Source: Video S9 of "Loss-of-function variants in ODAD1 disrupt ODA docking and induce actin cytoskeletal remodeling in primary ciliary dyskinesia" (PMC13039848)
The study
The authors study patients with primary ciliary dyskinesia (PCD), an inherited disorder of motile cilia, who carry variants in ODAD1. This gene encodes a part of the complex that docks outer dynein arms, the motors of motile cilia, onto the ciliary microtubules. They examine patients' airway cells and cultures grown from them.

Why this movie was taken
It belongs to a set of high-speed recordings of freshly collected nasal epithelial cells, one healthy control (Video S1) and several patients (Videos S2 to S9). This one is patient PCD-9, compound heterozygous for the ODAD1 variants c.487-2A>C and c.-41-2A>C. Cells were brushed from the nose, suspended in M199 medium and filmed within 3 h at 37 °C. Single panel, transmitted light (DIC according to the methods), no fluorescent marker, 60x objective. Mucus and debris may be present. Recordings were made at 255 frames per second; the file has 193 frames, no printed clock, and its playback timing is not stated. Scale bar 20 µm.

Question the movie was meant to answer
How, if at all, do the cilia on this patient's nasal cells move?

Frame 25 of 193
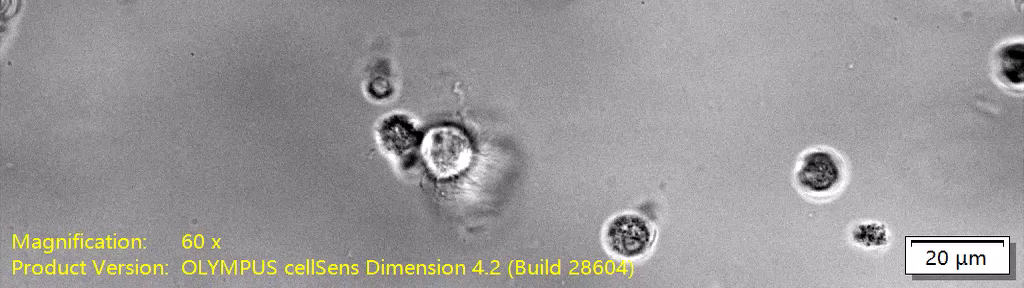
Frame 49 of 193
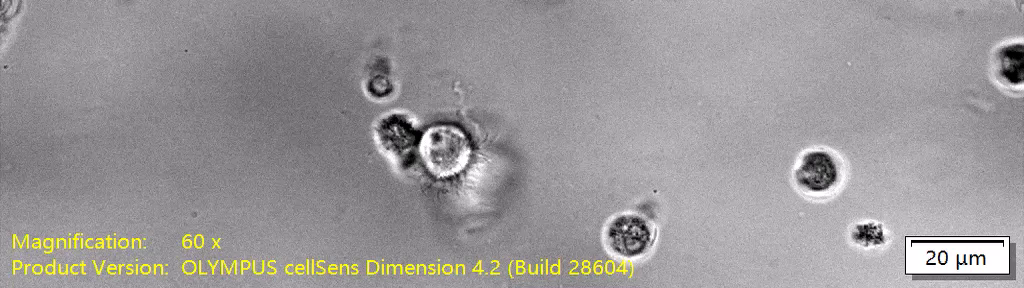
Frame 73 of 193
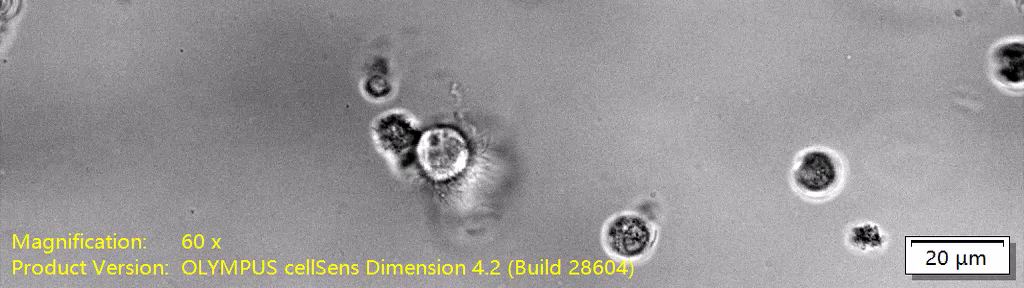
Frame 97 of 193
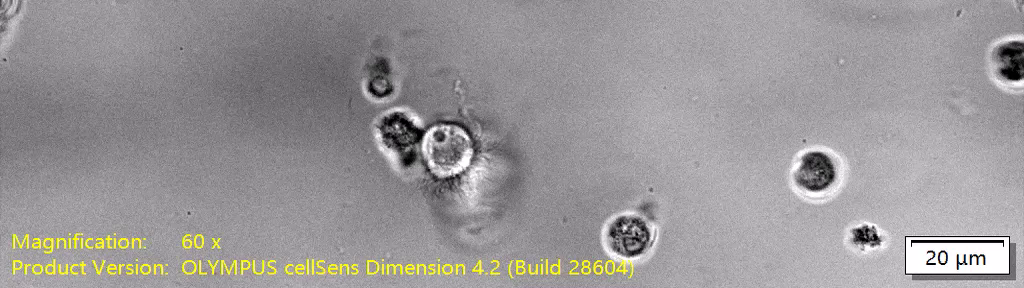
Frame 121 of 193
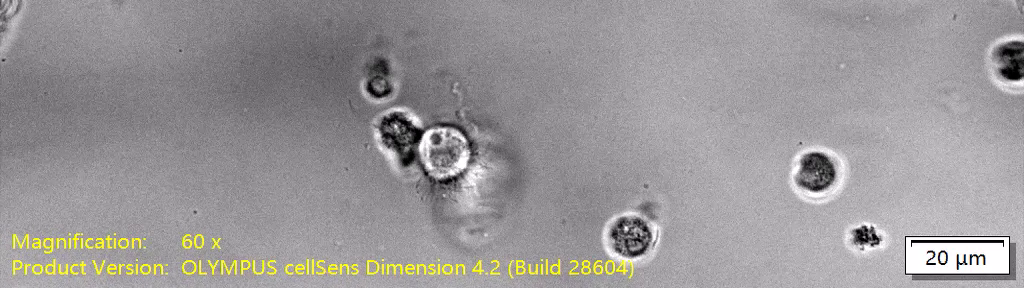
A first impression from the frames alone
A bead near the cilia tips often swings the same way as the cell jumps, not the opposite way. A small refractile bead appears near the tips of the flank cilia in most sampled frames, roughly 3 to 4 µm beyond the cell surface. It is probably mucus or debris caught on cilia. By eye it moves sideways by up to about 3 µm relative to the cell centre. From frame 25 to 28 it goes about 3 µm in the kick direction while the cell goes only about 1 µm. It travels with the cell from 171 to 176, and by 187 to 193 lies further in the kick direction relative to the cell. It also leads the cell back during some slow returns (33 to 39). A cell thrown by the reaction to these cilia should show tips moving opposite to the body. Either other cilia drive the jump, the cell rolls so its flank swings with it, or the tips pull on something. This challenges my simple stroke-and-reaction reading in the notes. I identified the bead by eye at about 5-frame spacing, and different dots could be confused.

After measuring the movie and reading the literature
Debris speck rides along when cell jerks
A speck caught on the cilia of one jerking patient cell moved the same way as the cell in all four large jerks, and in three of the four it moved no differently than if it were simply carried along, so it does not show which cilia cause the jerk.

The cell in this movie makes four quick large jerks toward the lower left, each followed by a slow return. The first reader saw a bead near the flank cilia tips moving with the cell and asked whether that contradicts a simple stroke-and-reaction picture.

The bead is real and, as far as a partly by-eye track can show, one object, located in 181 of 193 frames. In 4 of 4 large jerks it goes the cell's way: 4.2, 3.0, 1.8 and 4.3 µm against 1.8, 2.3, 2.1 and 3.2 µm. Stationary cells nearby show that the stage did not move. Smaller cell movements were inconsistent: over frames 119-124 the bead went the opposite way.

Does the bead do more than ride along? In 3 of 4 jerks its movement relative to the body is no larger than between jerks. In the first jerk it runs ahead by 1.3 to 2.5 µm, beyond the non-jerk range under all 16 ways of correcting for the cell. So carriage fits three jerks, and the first contains a real forward swing. The bead's cilia also swing back 1.4 µm in frames 33-39 while the cell hardly moves.

The cell also turns during jerks, which is the reader's "flank swings with it" option. How much this matters is less certain than I first wrote. Turning read from cell texture raises the explained part of the bead's path from 71% to 89%; turning read from the axis to the granular neighbour raises it only to 75%. The two measures agree moderately (r = 0.64). Roll out of the image plane was not measured, and independent movement below about 1 µm cannot be excluded.

What drives the jerks was not tested. The blurred lower-right tuft lags the body in 4 of 4 jerks, as expected if it pushes the cell, but drag or contact would look the same. The bead's own cilia are an unlikely engine because their movement is not locked to the jerks.

In PCD-7 (Video S7), debris on one cell moves with that cell's single jerk, a step reached in 1.2% of other windows, though velocities otherwise barely correlate (0.15). No control was tracked.

The paper does not describe jerks or this bead, but its Methods warn that adherent debris can give apparent retained motility. Simulated ciliates already show stroke-linked advance and return. What remains is a modest caution, from one bead on one cell: correct for the cell's own shift and turn before reading attached debris as ciliary beating.

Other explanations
1. Other cilia, mainly the blurred lower-right tuft, drive the kicks: about 45%, compatible with carriage. For: tuft regions move less than the body in 4 of 4 kicks (right edge 0.54, 0.67, 0.35, 1.23 µm; bottom 0-0.3). Against: drag, contact or separate out-of-focus material would lag too; stroke direction not resolved. The needed test (in-focus tuft, or side view) cannot be run here.
2. The bead's cilia drive the kick by pulling on something: about 7%. For: kick 1 lead. Against: residual inside the null in 3 of 4.
3. Simple stroke and reaction by the bead's own cilia: about 10%. Predicts opposite residual; kick 3 gives -0.28 (texture) to -1.04 µm (pair axis), inside the null, and the small event 119-124 is opposite; kick 1 is the reverse.
4. Different dots confused: about 5%. Path is continuous at 1-frame spacing through the kicks; weak stretches are 40-52, 78-92, 134-141, outside most of the kicks.
5. Stage drift or focus artefact: about 2%; reference cells stay still.

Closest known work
Nearest: PMC8187229 (opened, passages), simulated multiciliated spheres that move forward in the power stroke and back in recovery when cilia are synchronous. Same: stroke-linked jerk and return. Differs: simulation, no debris.
PMC6197291 (opened, passages): bead on the tip of a single tracheal cilium fixed to glass. Differs: base fixed, so no carriage.
PMC4518617 (opened, whole abstract): cilium-tip tracking on nasal brushings and free beads for flow in controls. Differs: no cell recoil.
PMC10651219 and PMC8835943 (opened, passages): reduced beat frequency in ODAD1 splice variants; residual motility is known.
PMC12517402 (search result only, not opened): bead on a cilium tip of an immobilised Tetrahymena.
Left as new: only the measurement that, on one loose patient cell, attached debris goes with the cell's jerks.

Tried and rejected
Automatic linking jumped to a near-cell blob (42-52, 77-95) and mis-tracked 20-26; corrected by eye, so the track is not fully independent of the observer. Sector flow of cilia gave mixed signs near the surface and was not used; outer-band angles are biased by cell translation. Bead-against-cell velocity correlation after derotation was weak (0.11; 0.31 before). Pair-axis rotation was run as an alternative and improved the fit only from 71% to 75%. The earlier statement that rotation accounts for the whole path is therefore narrowed. A second round body in S7 could not be tracked (correlation down to 0.25).

